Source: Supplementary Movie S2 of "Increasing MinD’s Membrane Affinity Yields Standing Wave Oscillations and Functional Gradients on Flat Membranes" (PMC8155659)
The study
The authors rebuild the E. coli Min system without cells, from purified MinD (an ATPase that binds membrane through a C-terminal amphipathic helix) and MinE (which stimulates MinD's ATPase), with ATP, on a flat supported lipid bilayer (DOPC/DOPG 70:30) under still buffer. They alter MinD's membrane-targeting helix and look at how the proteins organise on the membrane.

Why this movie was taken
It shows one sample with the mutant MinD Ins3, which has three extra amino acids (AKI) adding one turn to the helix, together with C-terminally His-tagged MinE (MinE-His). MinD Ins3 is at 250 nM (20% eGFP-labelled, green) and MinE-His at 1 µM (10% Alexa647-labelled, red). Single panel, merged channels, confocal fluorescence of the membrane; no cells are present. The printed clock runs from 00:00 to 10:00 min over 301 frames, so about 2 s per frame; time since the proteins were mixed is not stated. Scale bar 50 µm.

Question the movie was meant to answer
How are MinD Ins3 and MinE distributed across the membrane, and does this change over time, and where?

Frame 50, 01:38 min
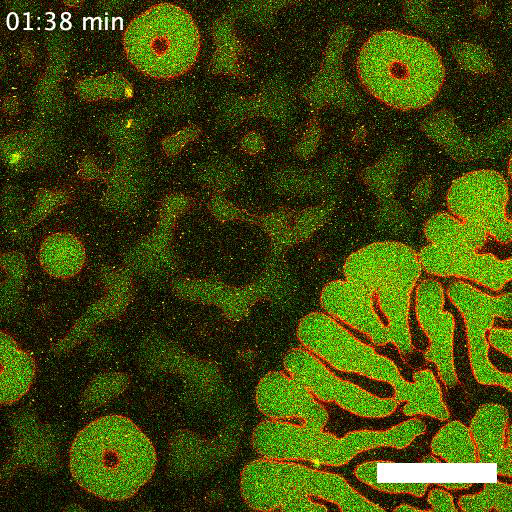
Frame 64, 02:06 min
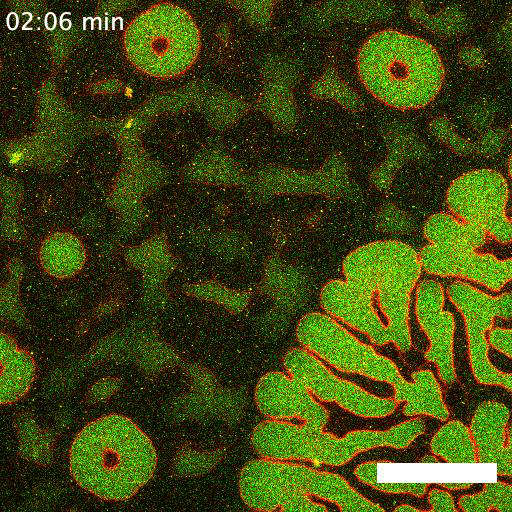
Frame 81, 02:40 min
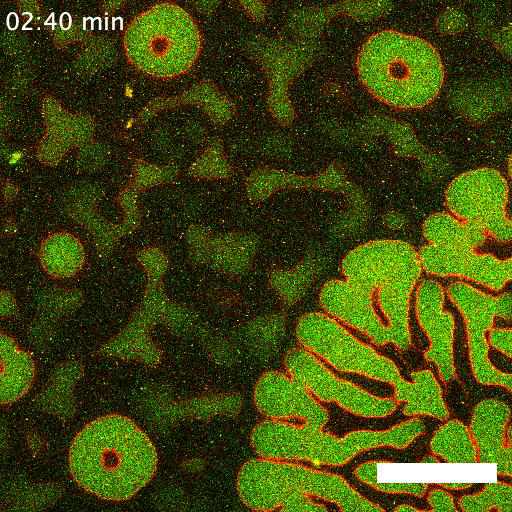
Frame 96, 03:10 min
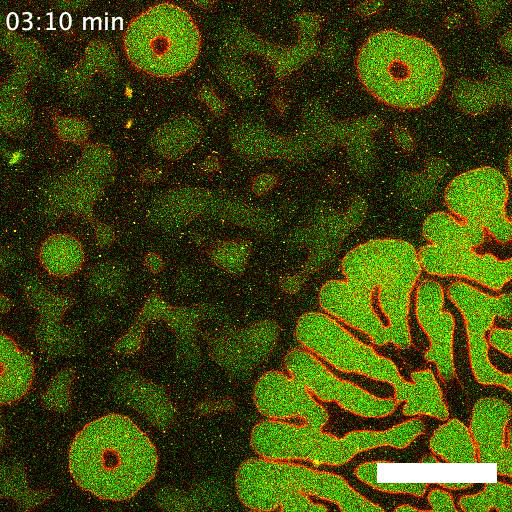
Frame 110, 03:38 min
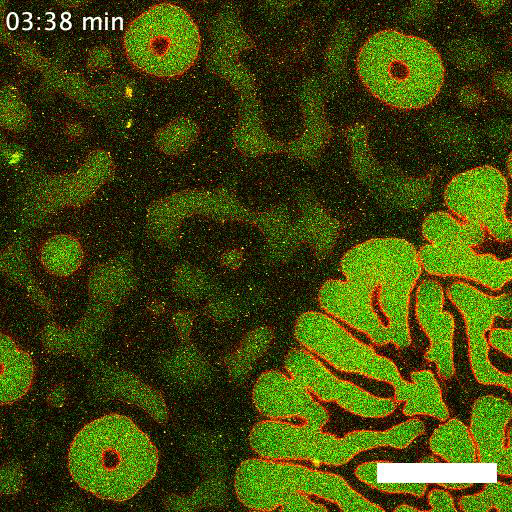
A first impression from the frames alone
One site acts as a recurring target centre, and its ring becomes more symmetric with each cycle. Seen: a patch shrinks to a MinE-rimmed remnant at nearly the same place around 01:50, 04:38, 07:06 and 09:45, and new MinD surrounds it each time. The surround is only an arc in the first cycle, a branched network around a clearing in the second, a nearly closed ring in the third and almost concentric by 09:30. Inference: the standing wave has spatial memory and may be ordering locally or pinned by a membrane feature. The notes report the repetition but not this possible progressive ordering.

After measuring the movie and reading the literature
A repeating bull's-eye, without proven growing order
In a cell-free bacterial Min system, one protein patch returned at nearly the same spot in 4 of 4 cycles and was encircled by new protein each time, but its ring was already about 90% closed in the first cycle and, across the other 37 repeating sites in the field, rings did not become more complete.

The claim that rings become more ordered did not survive comparison with the rest of the field, so that comes first. Among the other 37 recurrent sites in this movie, ring closure shows no trend (+0.002 per cycle, p = 0.65), and no rise appears in the three other movies: S3 is flat over 53 sites, and S1 (109) and S4 (91) fall, even with a threshold that follows brightness.

What is real is the return. MinD with a lengthened membrane helix forms patches that shrink behind a MinE-rich rim and vanish while new MinD fills the gaps. At the spot below the upper disc this happens in 4 of 4 cycles, with a period of about 150 s and the surround in antiphase. The remnant moves only about 4 µm in all, a tenth of the pattern spacing.

Round the tracked centre, the ring is 89, 90, 97 and 97% closed at its best phase. Leaving out the specks changes little. The first ring is thus not merely an arc: it is 69% closed at frame 56 and 89% at frame 71, so much of the apparent progress comes from comparing different phases. Brightness round the ring does not become more even, though its radius does in the last cycle. With the second threshold the rise is smaller and not steady.

Twelve of the 37 other sites rise as fast or faster, and ordinary cycle-to-cycle scatter would give such a gain a third of the time. Drift is ordinary too: 13 of 37 sites drift less, which speaks against special pinning. Some results point the other way. This is the only one of 38 sites to reach 96% closure; only 2 of 11 other sites with four cycles match its slope; and all 4 other well-closed sites fell. Local ordering at this single site is therefore unproven rather than excluded.

Spatial memory, the other half of the reader's inference, holds across the field: the weak pattern correlates with itself at +0.51 one period later, a value that stays flat. Its cause is untested; rebinding to membrane cleared half a cycle earlier is inference.

The source paper names the pattern a standing wave with distinct zones and plots the recurrence in kymographs and time averages. Its Fig. S3b shows a still of this field without discussing the target. Related work describes Min standing waves as fixed-point oscillations or as chaotic.

Verdict: recurrence confirmed and already reported in kind; field-wide ordering and pinning not supported.

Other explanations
1. Genuine local ordering at this site, perhaps helped by the stationary disc (about 10%). For: closure rises, the centre moves towards the disc, and other well-closed sites fell instead (0 of 4 rose). Against: one hand-picked site, four cycles, evenness unchanged, rise not monotone with the second threshold. Influence of the disc was not tested.
2. Pinning by a membrane defect or the bright specks (about 5%). For: specks are immobile and adjacent. Against: they lie on the ring, not at its centre; 13 of 37 other sites drift less; leaving out their sectors changes little. Membrane itself was not imaged, so a hidden defect cannot be excluded.
3. Field-wide maturation into targets (about 1%). Against: no rise in any of 4 movies. In S1 and S4 closure falls (-0.023 and -0.0055 per cycle, brightness-following threshold), so loss of ring closure is seen there; why is untested.
4. Imaging artefact (about 1%). Against: no repeats or visible drift.

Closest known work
Nearest: PMC8155659, the source paper (opened): same sample and same recurrence of zones in antiphase. Left as new: only the per-cycle measurement of one target, with no field trend. PMC8175580 (opened): Min standing-wave chaos at low bulk height, with a characteristic wavelength and multistability; wild-type proteins in thin chambers, stressing incoherence. PMC9177070 (opened): standing waves oscillate at a fixed point, mode set by MinD binding and dissociation, citing this mutant; artificial cells. PMC6117030 (opened): model of geometry-guided Min waves and standing waves; no ring ordering in the passages read. PMC6158289 and PMC5473585 were seen in search only. The flow-cell "burst" paper was not reached (a check failed) and is known through the source's citation.

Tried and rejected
Fixed-centre site search left out the reported site through masking; redone with tracked centres, then with the site removed from its own comparison group, a threshold that follows brightness, and S4 added. My earlier statement that 36% of 39 sites match the slope included the site itself and a slightly low cut-off; it is replaced by 12 of 37. The earlier S1 slope (-0.057) was partly fading; with the other threshold it is -0.023, still negative. Radial-variance concentricity was low at most main and S1 sites and was not used, although it rose at some S3 sites. A check's speck centroids mix two specks and are not used as a drift measure; drift rests on views. Untested: causes of memory, influence of the disc, membrane defects, longer recording.

